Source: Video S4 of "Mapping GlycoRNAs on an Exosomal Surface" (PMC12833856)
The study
The authors isolate exosomes (small vesicles of endosomal origin) made by skin keratinocytes, label glycans and RNA on their outer surface, and use enzymes that digest RNA (RNase A) or remove N-linked glycans (PNGase F) to test whether these surface molecules matter when macrophages meet the exosomes.

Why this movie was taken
It is one of four live-cell confocal movies of cultured mouse proinflammatory macrophages incubated with keratinocyte exosomes. The exosomes were stained with ExoGlow, a membrane dye; the red signal is presumably this dye, and the grey image appears to be transmitted light showing the cells. From the file order this is the control with exosomes not treated with RNase A, the partner of a movie with RNase A-treated exosomes; no label in the frames confirms this. Single panel, 300 frames. Scale bar 10 µm. No clock is printed and the frame interval is not given in the text available.

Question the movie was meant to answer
Does the exosome dye signal associate with the macrophages over time, and if so, where and how much?

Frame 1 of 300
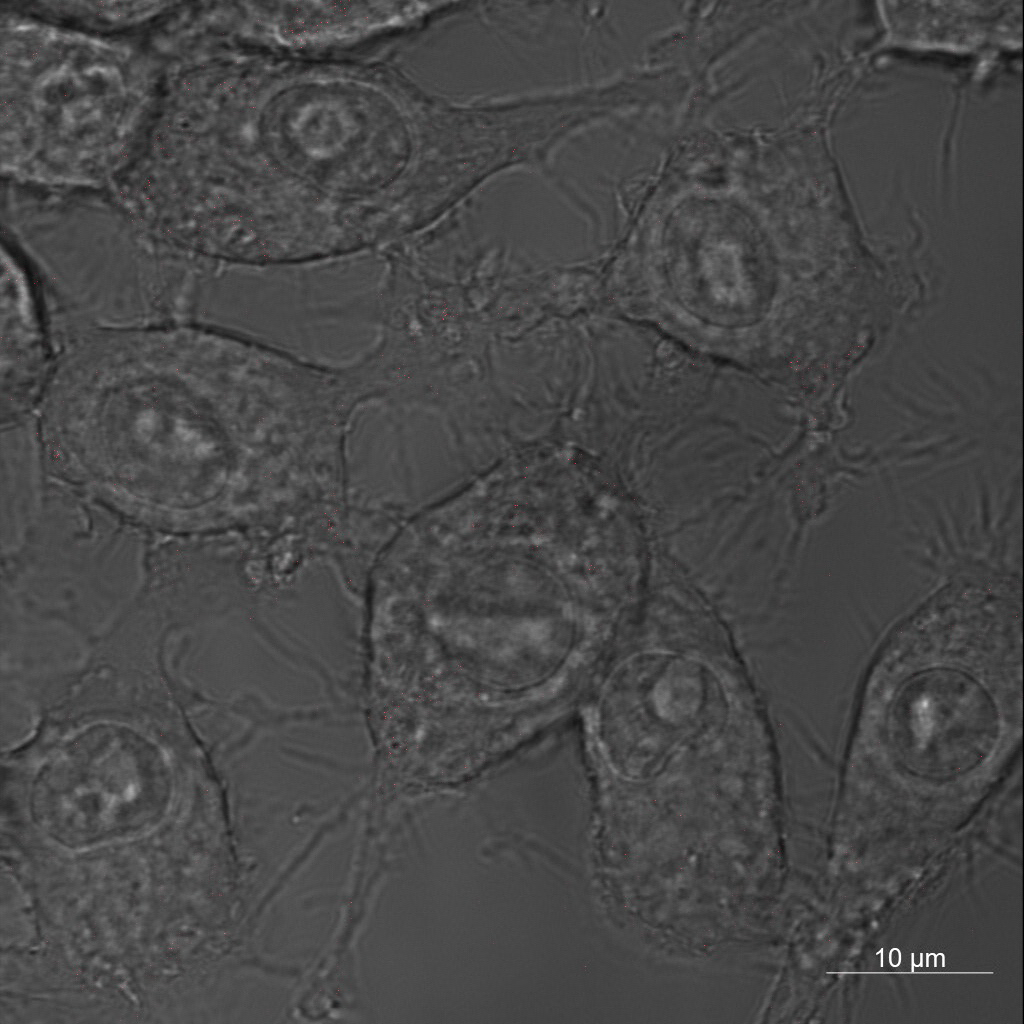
These proinflammatory macrophages are sampling a medium that should contain keratinocyte exosomes, but so far they carry very little of the vesicles' dye. The cells are well spread and look healthy: each has an oval nucleus with prominent nucleoli, a granular cytoplasm probably rich in endosomes, lysosomes and mitochondria, and fine processes that grip the substrate or reach neighbours. In macrophages generally, exosomes dock on surface receptors and are then carried inward by endocytosis or macropinocytosis, passing through endosomes toward lysosomes; some may instead fuse with a membrane.

The experiment asks whether RNA and N-glycans displayed on the exosome help with that first contact. This movie is probably the arm with surface RNA left intact, so it should show the baseline association.

ExoGlow appears only as faint, isolated specks, with small clusters near cell margins, in peripheral cytoplasm and along processes between cells. The specks favour cells over bare substrate, which fits a few early-bound vesicles, but autofluorescence or detector noise could contribute at this level. Single exosomes are smaller than the resolution limit, and one view cannot separate vesicles on the membrane from those inside. Growing, persistent clusters that travel with the cytoplasm would argue for real uptake.

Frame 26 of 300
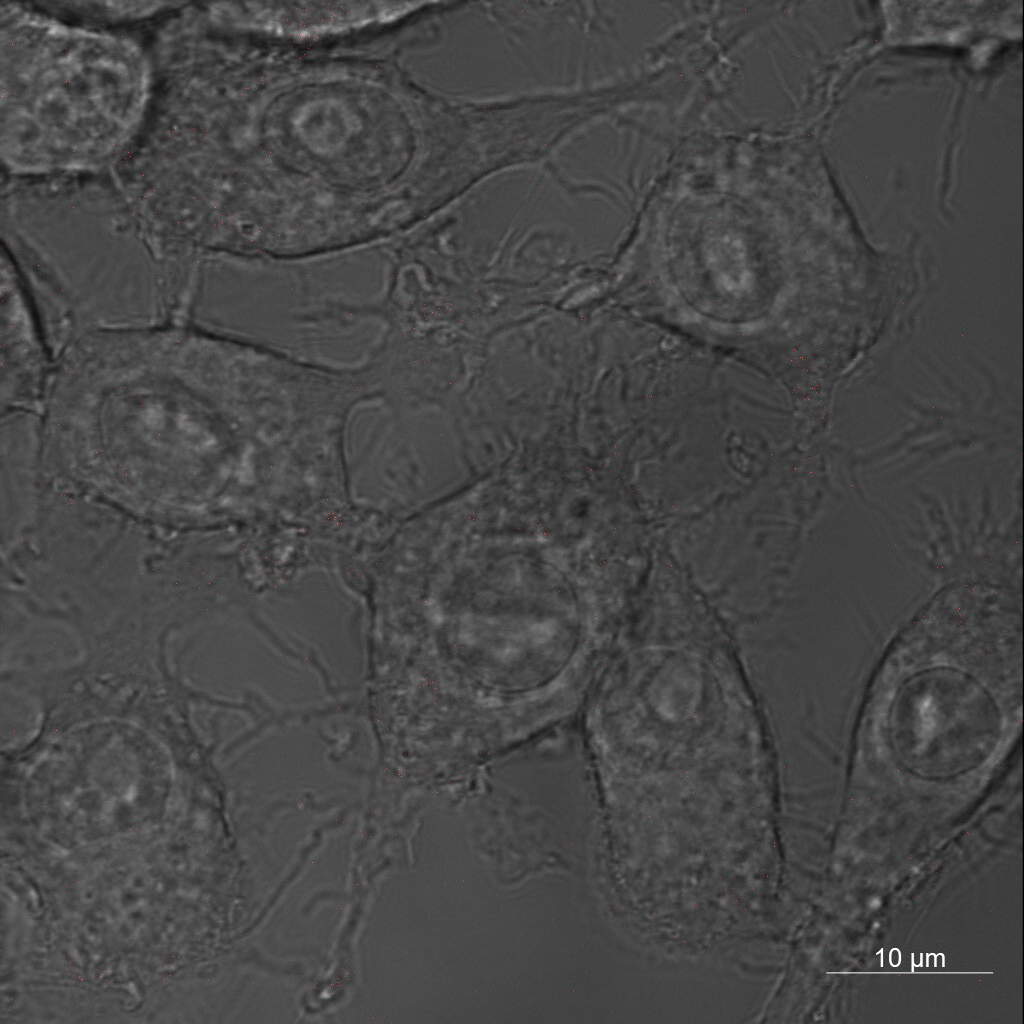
The macrophages are actively remodelling their edges while their bodies and nuclei stay almost in place, so they are probing the surroundings rather than migrating. Thin membrane folds between the central cells curl, loop and change shape, and the central cell's once-sharp upper margin now blends into a thin, ruffled sheet. Actin assembly under the membrane probably drives this. In macrophages, such ruffles can close into macropinosomes, one possible route for exosomes, but no closure is seen here.

The faint signal has not visibly increased. Individual specks flicker, yet the same sites keep returning: the upper-right cell's lower process, the central sheet, the knot beside the left cell, and the peripheral cytoplasm of the upper cell. Such recurrence rules out pure detector noise there. Since these sites hold steady, they could be autofluorescent granules or vesicles taken up before filming. A small vacuole in the upper cell's lower cytoplasm, present from the start, changes contrast as it shifts, and some recurring specks lie beside it, too few to show that it holds dye. Membrane activity is therefore well ahead of any new exosome association.

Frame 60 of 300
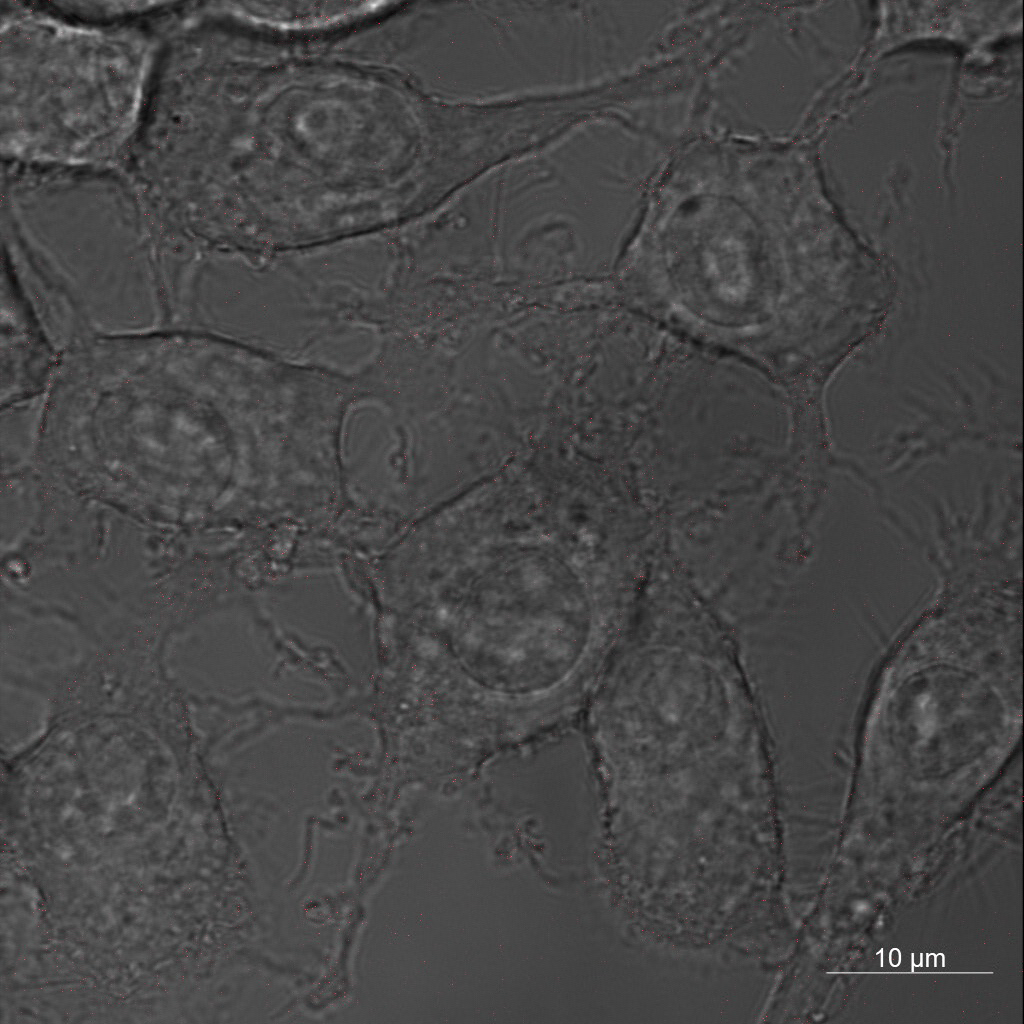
The macrophages are starting to carry ExoGlow along their outer surface, probably because labelled material is now reaching this field. The specks are still faint, but from about the middle of this interval they become more numerous and trace cell margins, the thin sheet above the central cell and many processes. The margin signal rises about fourfold. Open substrate also rises from almost nothing to a low level, so vesicles or dye seem to be arriving everywhere and collecting best on cells. Thin margins and processes expose much membrane for little volume, so exosomes docking there would give this pattern. Dye leaving vesicles, or free dye entering the plasma membrane, could look the same. No bright cluster has formed in the deeper cytoplasm, so the evidence favours surface association over internalisation.

The cells keep remodelling: the looping folds between them flatten into a thinner, speckled sheet, and the upper-right cell draws its lower extension into a narrower stalk. A dark vacuole beside that cell's nucleus becomes more distinct but holds no obvious dye. The nuclear outlines of the oval and lower-left cells fade, so the focal plane may be moving relative to these cells.

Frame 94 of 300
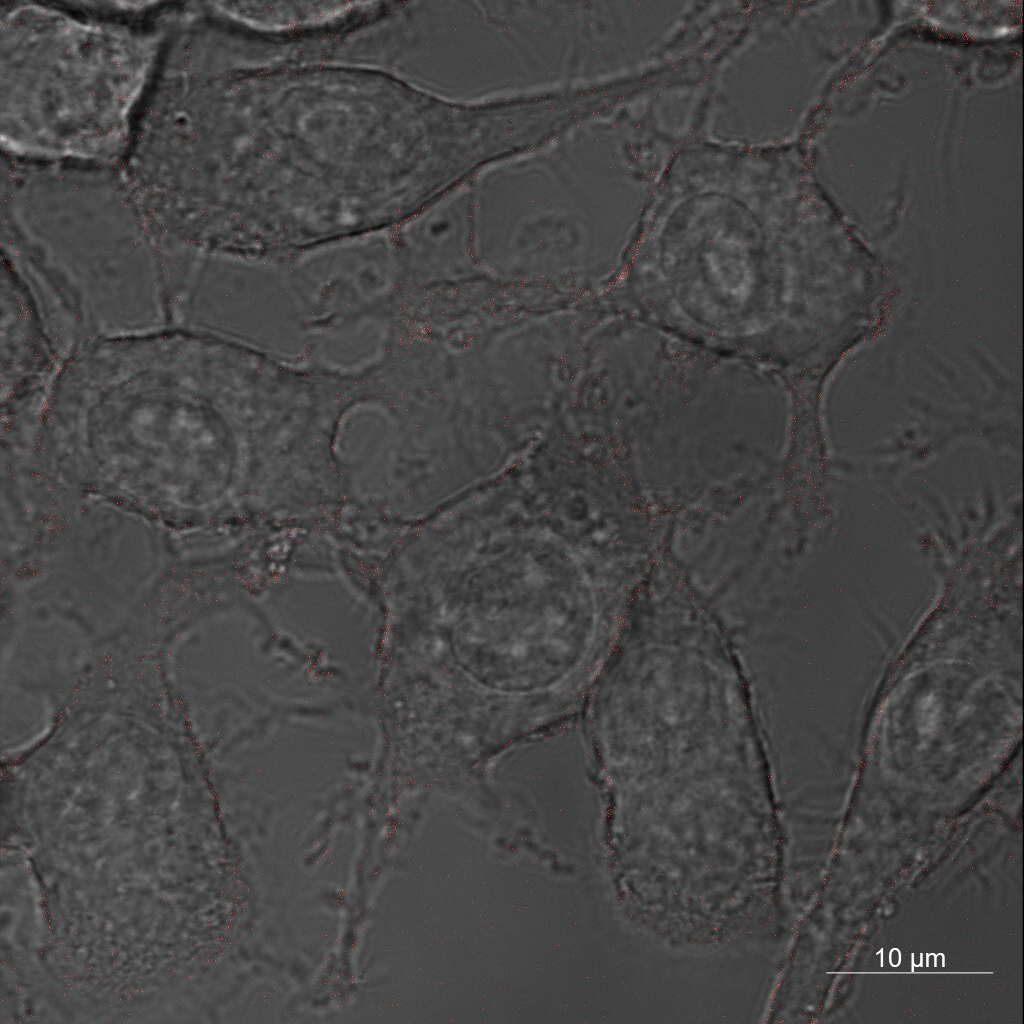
The macrophages keep gaining ExoGlow at their surface: the margin signal roughly triples over this interval, while open substrate stays at its earlier low level. The dye is therefore concentrating on membrane rather than simply rising everywhere in the field. The scattered specks now join into thin, broken lines along cell margins, the contact at the left cell's outer edge and the processes between cells. The strongest stretch lies where the upper-right cell narrows into its process toward the central sheet. Nuclei stay nearly clear.

Side membranes seen edge-on pack more surface into each pixel, which would outline cells this way. Many docked exosomes could produce these lines, but so could dye spreading through the plasma membrane after vesicle fusion or transfer; lipophilic dyes on vesicles can diffuse to other membranes (PMC7768372). No bright cluster has moved inward, so uptake remains unproven.

The central cell's ruffled upper-left margin sharpens into a firmer edge, and the thin process reaching it from the left breaks up, probably by retraction. The dark vacuole beside the upper-right nucleus fades away; collapse, movement or a slight focus shift could explain that.

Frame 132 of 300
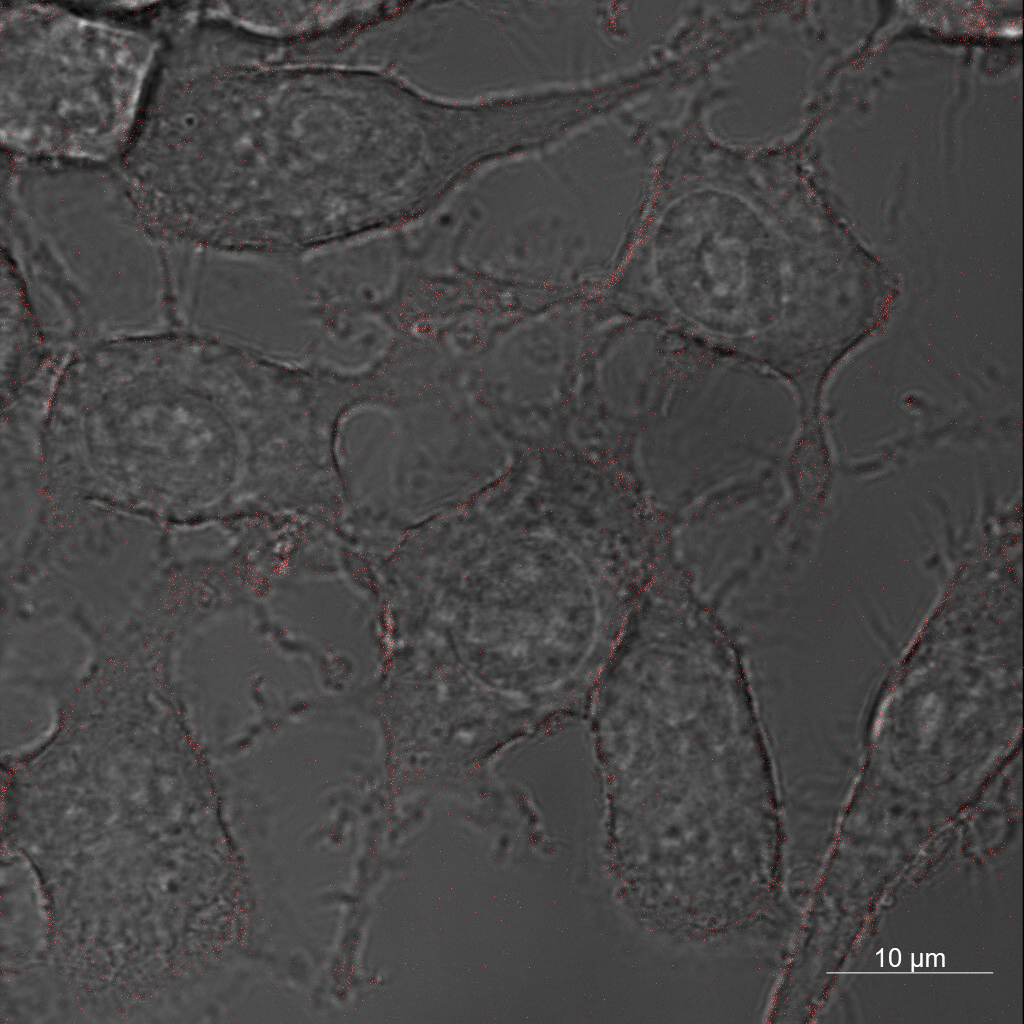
The macrophages are still accumulating ExoGlow at their surface, and the margin signal nearly doubles again. Every cell in view gains together, so they probably draw on a common supply in the medium. The broken lines extend along more of each outline. The upper-right cell's side facing the central sheet is now marked over most of its length, and a patch on the central cell's left edge strengthens and persists.

Folded membrane also collects dye, notably the knot of small vesicle-like bodies between the left and central cells, the curled folds in the central sheet, and rounded bodies that form on fine branches left of the central cell. Crowded membrane could concentrate either docked exosomes or dye spread through the bilayer. A few weak puncta persist in the cytoplasm of the upper and central cells, but similar spots were there before the dye rose, so they are poor evidence of new uptake. The deeper cytoplasm is otherwise sparsely labelled.

The upper-right cell's lower extension thins to a neck with a small swelling, and the central cell's pointed tip blunts. Both fit actomyosin-driven retraction, so dye gain does not depend on cells spreading.

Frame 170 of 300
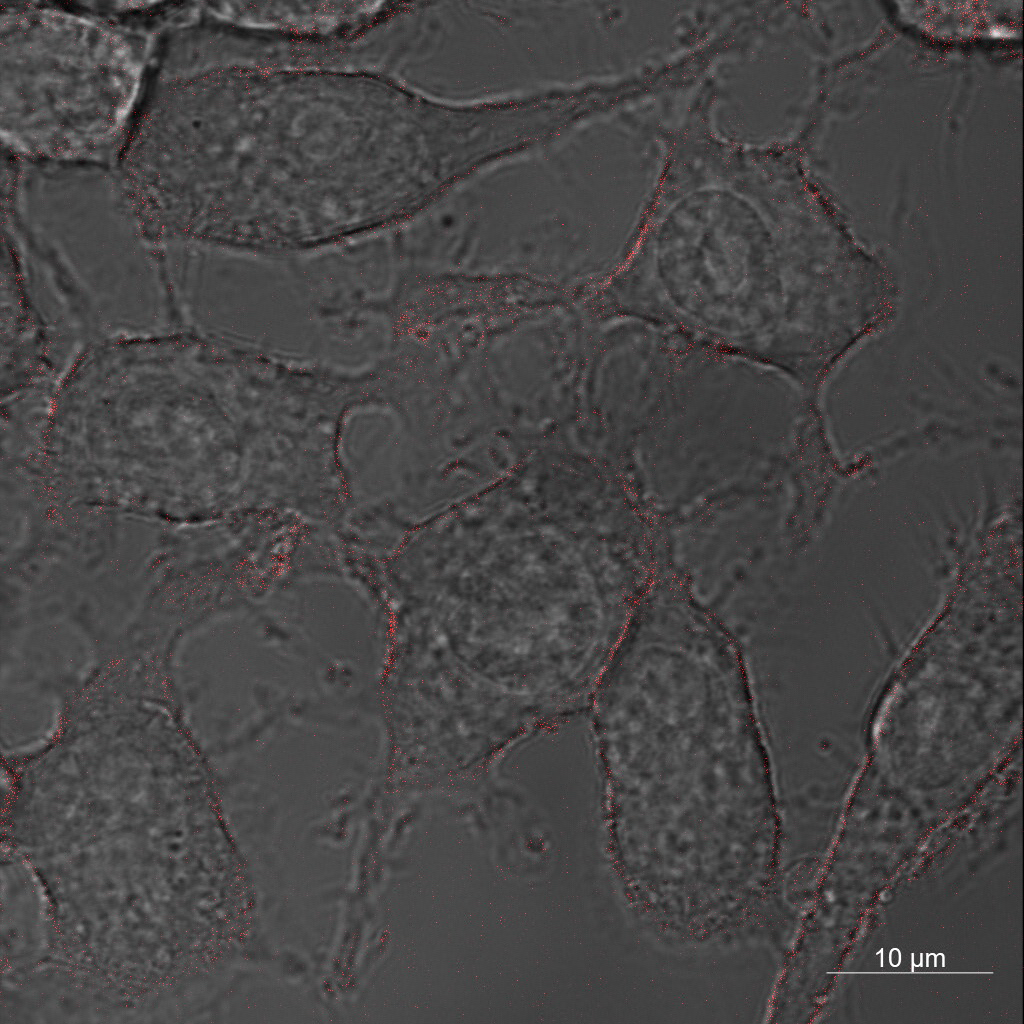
The macrophages keep adding ExoGlow along their outlines at nearly the same pace as before, with margins about 45% stronger by the end of the interval. The gain is shared by all cells and shows as fuller lines on the left cell's outer edge, the central cell's sides and lower margin, and around the oval cell beside it. Such even, edge-wide labelling looks increasingly like dye spread through the plasma membrane, although many docked exosomes below the resolution limit could still produce it. The steady pace argues that binding sites are not yet full and that supply is holding.

The small vesicle-like bodies in the central sheet stay labelled and nearly stationary throughout. They are therefore stable membrane-rich sites rather than endosomes seen travelling inward. The dark vacuole in the upper cell remains without clear dye. A weak punctum in the central cell brightens a little, a few micrometres inside its left margin, but it is too faint to identify, so uptake remains unproven.

The cells also remodel their processes. The swelling on the upper-right cell's lower extension gives way to a flatter fan and a side branch ending in a labelled tip. Fine branches left of the central cell fade, and the labelled rounded bodies beside them shrink. These are probably retraction remnants, although movement out of focus could contribute.

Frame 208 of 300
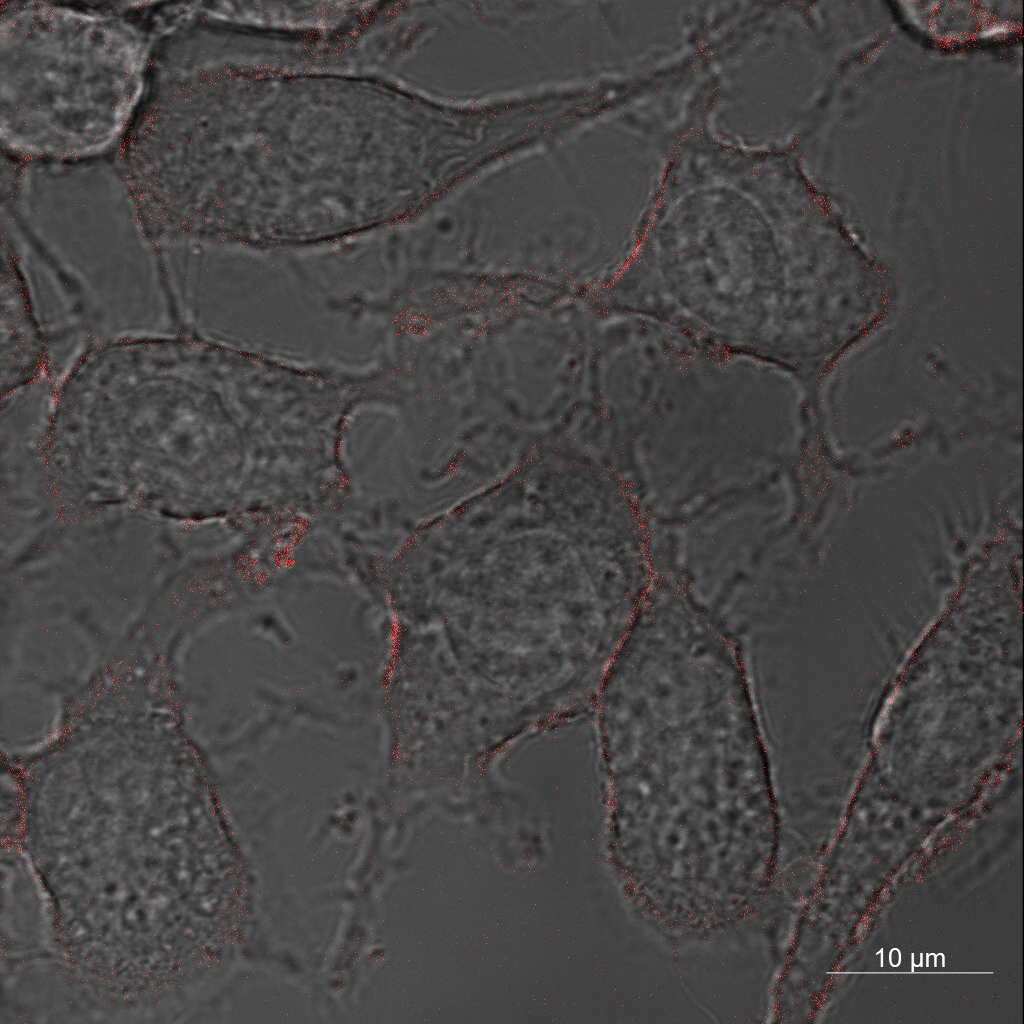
The macrophages keep gaining ExoGlow around their whole outlines: margins strengthen by roughly a quarter, and every measured cell shares in it. Membrane-rich sites rise too. The knot of small bodies between the left and central cells becomes more densely labelled in place, and the patch on the central cell's left edge brightens. Folded membrane could keep trapping exosomes there, or simply pack dyed bilayer into a small area.

Two rounded structures deserve care. The partly visible cell at the upper-right corner shows a labelled ring about 2-3 µm across within its outline, and a rounded membrane body in the cleft between the oval and far-right cells also gains dye. The ring could be a dyed compartment, but a fold or oblique cut of surface membrane would look the same.

The lower-left and oval cells show more distinct cytoplasmic granules and vacuoles. These may be endosomes or lysosomes, although a focus shift could sharpen them, and they show no matching ExoGlow. Surface association therefore remains the best-supported reading.

The upper-right cell's lower fan thins and its side-branch tip changes shape. A labelled spot now lies farther along the adjoining thin process, possibly transported membrane or a newly docked cluster.

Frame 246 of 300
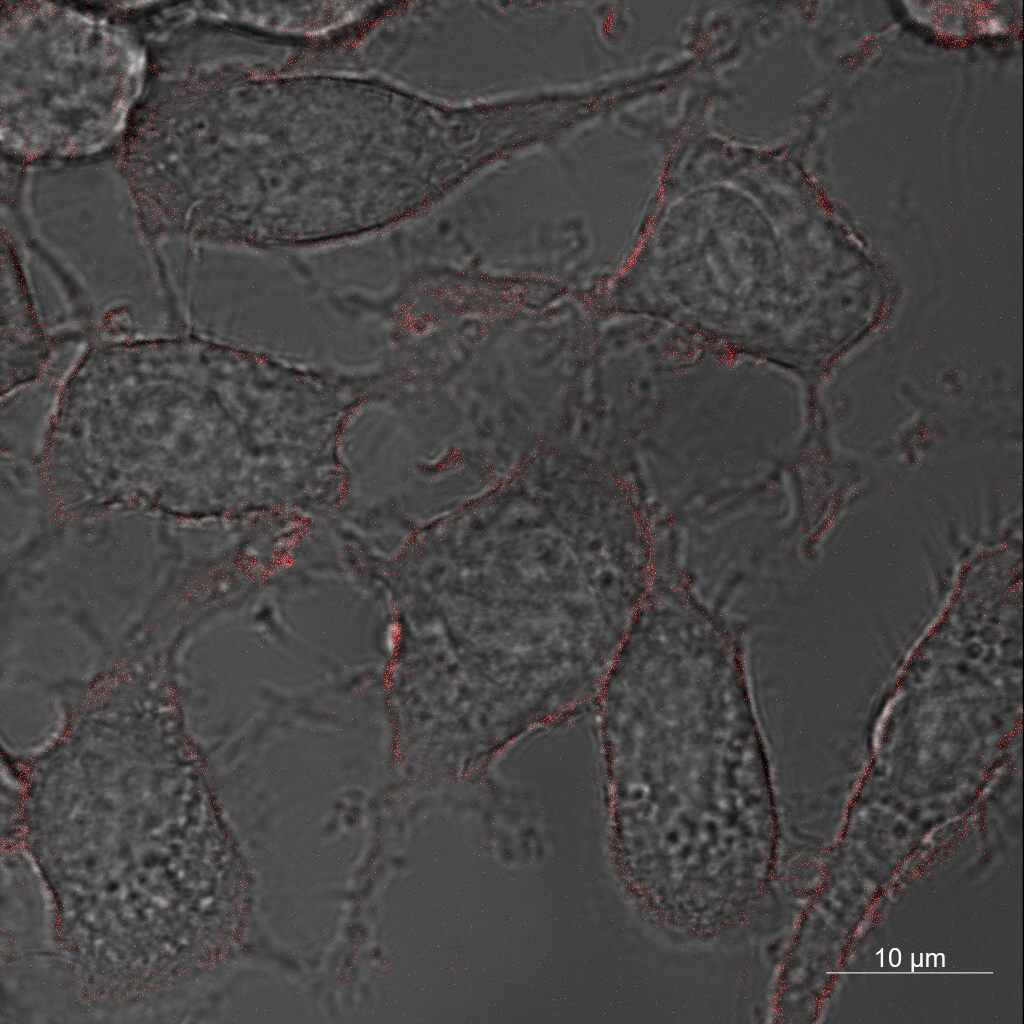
The macrophages are still gaining ExoGlow along their outlines, a little more slowly than before, with margins about 15-20% stronger by the end of the interval. The substrate signal does not fall, so nothing here suggests that the supply of vesicles or dye is running out.

Membrane reshaping continues to carry the label. A small loop rises from the left cell's upper margin late in the interval and carries ExoGlow as it enlarges. It is probably an actin-driven ruffle or a bleb. Its labelling shows that surface dye follows newly folded membrane, but the loop does not visibly close and move inward. In the cleft beside the oval cell, the far-right cell's margin bows inward around the rounded membrane body, and the dye is strongest along this cupped side. That could be early engulfment, or simply a bleb pressing into a neighbour. The upper-right cell's lower extension also widens into a triangular fan with a labelled edge.

Round vacuoles grow clearer in the oval, lower-left and far-right cells, while the upper cell's cytoplasm changes little. A uniform focus shift is thus not the whole explanation; enlarging endosomes or macropinosomes are possible. The vacuoles hold no obvious dye, and exosome uptake remains unproven.

